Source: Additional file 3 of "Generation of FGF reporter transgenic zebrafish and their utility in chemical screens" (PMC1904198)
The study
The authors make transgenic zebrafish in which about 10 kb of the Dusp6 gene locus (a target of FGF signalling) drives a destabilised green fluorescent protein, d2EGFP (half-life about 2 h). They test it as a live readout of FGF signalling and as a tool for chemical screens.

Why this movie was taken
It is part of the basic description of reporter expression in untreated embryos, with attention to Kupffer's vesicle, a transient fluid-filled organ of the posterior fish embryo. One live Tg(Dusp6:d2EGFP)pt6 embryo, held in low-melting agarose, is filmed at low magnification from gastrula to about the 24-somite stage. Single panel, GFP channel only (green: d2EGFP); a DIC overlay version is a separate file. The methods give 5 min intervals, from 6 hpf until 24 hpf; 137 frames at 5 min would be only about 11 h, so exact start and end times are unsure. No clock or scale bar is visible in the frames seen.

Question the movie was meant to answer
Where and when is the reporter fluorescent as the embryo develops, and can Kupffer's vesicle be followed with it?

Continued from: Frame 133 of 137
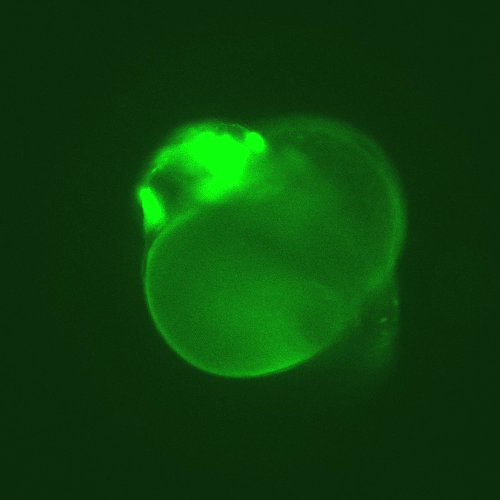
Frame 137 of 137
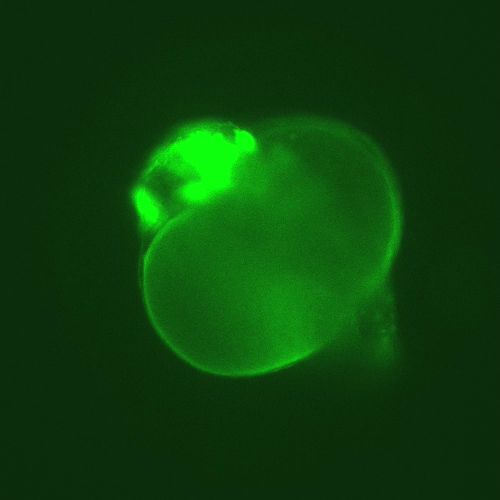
The embryo is settling into slow, steady movement after the abrupt shifts. Over 20 minutes the yolk ball slides slightly toward the head; relative to it, the midbrain-hindbrain domain creeps forward while the posterior foci move farther around the yolk, away from the head. In-plane turning cannot produce that divergence. Axis lengthening or trunk straightening could, but the yolk glow also sweeps toward the tail, so residual roll contributes.

The midbrain-hindbrain domain moves more than the head-front patch, narrowing the dark space between them, probably through a change of view. Retina remains the best reading of that patch: it is continuous with the crescent beside the lens-shaped body seen in DIC, and FGF signals from forebrain and olfactory tissue are known to set nasal identity in the zebrafish eye (PMC4712879). Some forebrain or olfactory tissue could overlap it.

A faint posterior haze becomes slightly clearer, but it cannot be assigned to former Kupffer's vesicle cells. The reporter therefore followed the vesicle through probable forerunner gathering, lumen opening and closure, but not to its cells' final fate. Both head domains stay intense, fitting continuing FGF-responsive transcription, although near-saturated signal would hide modest changes.

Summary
FGF ligands activate receptors and Ras/ERK, which switches on Dusp6, a phosphatase that restrains ERK. The d2EGFP reporter follows that transcription with a lag. Times below assume 5 min per frame, which the stage range suggests may be too short.

At 0 h the late gastrula already reported regionally, along its thicker, probably dorsal side and in a patch at the margin. By 1 h 25 min that patch, probably dorsal forerunner cells, had travelled with the closing margin into a compact, brightening cluster. A roll at about 1 h 50 min then brought a head domain into view, probably the midbrain-hindbrain boundary, and by 3 h 15 min the axis had lengthened. The cluster hollowed into Kupffer's vesicle soon after and was a clear ring at 4 h 40 min. From about 7 h 30 min, the tailbud lifted away while the yolk constricted beneath it. The vesicle shrank and lost its lumen at roughly 8 h 30 min, leaving a bright cell cluster. Brain domains then dominated as the embryo rolled, probably exaggerating their gain. From about 10 h 25 min a run of same-direction turns, ending in one large swing, hid the vesicle cells; their fate remains unseen.

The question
The movie answers it largely. Reporter fluorescence appears on the probable dorsal side and its margin (frame 1), in probable forerunner cells (18–40), in the vesicle wall (57–99), and in the probable midbrain-hindbrain boundary and forebrain or eye (about 23–137, clearest late). The DIC version of the same embryo supports the head, eye, tailbud and vesicle positions; finer regional names stay provisional, and yolk glow and faint tail foci cannot be assigned securely.

Kupffer's vesicle can be followed clearly from lumen opening (40–57) through closure (99–107), and its compact remnant remains visible to about frame 130. Its origin from the marginal patch is likely, because that patch and a fainter one opposite closed in on each other, which rolling alone explains poorly. Its cells' final fate is unanswered. Developmental timing is approximate, and near-saturated head signal limits intensity comparisons.

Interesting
1. The former vesicle cells stay strongly reporter-positive for at least 100 minutes after the lumen closes (frames 107–128), while small foci appear beside them. Elsewhere, vesicle cells become migratory and sprout from the cluster after collapse (PMC12211557). Regression may not require loss of FGF response; confidence is moderate, because d2EGFP persists and cells become more densely packed. Nascent dusp6 RNA and phospho-ERK staining, plus brief FGF receptor inhibition before closure, would test this.

2. The open vesicle's wall is uneven, dimmest toward the yolk (frames 57–73). This could mean local differences in FGF response, or simply thinner cells there; vesicle cells are known to pack tightly at the anterior and spread thin at the posterior (PMC5800858). The pattern is moderately certain, its cause uncertain. Confocal imaging with membrane and ubiquitous reference markers could normalise signal per cell.

3. The lumen closes while the yolk beneath constricts and the tail separates (frames 91–107), with at least a dozen somites visible in DIC. Collapse is reported around the 14-somite stage, with cells converging into the lumen (PMC12211557). Mechanical remodelling might help collapse the vesicle, but both may simply follow developmental time. The coincidence is clear; causation is a guess. Locally blocking yolk constriction, or draining the vesicle early, while imaging both could separate them.

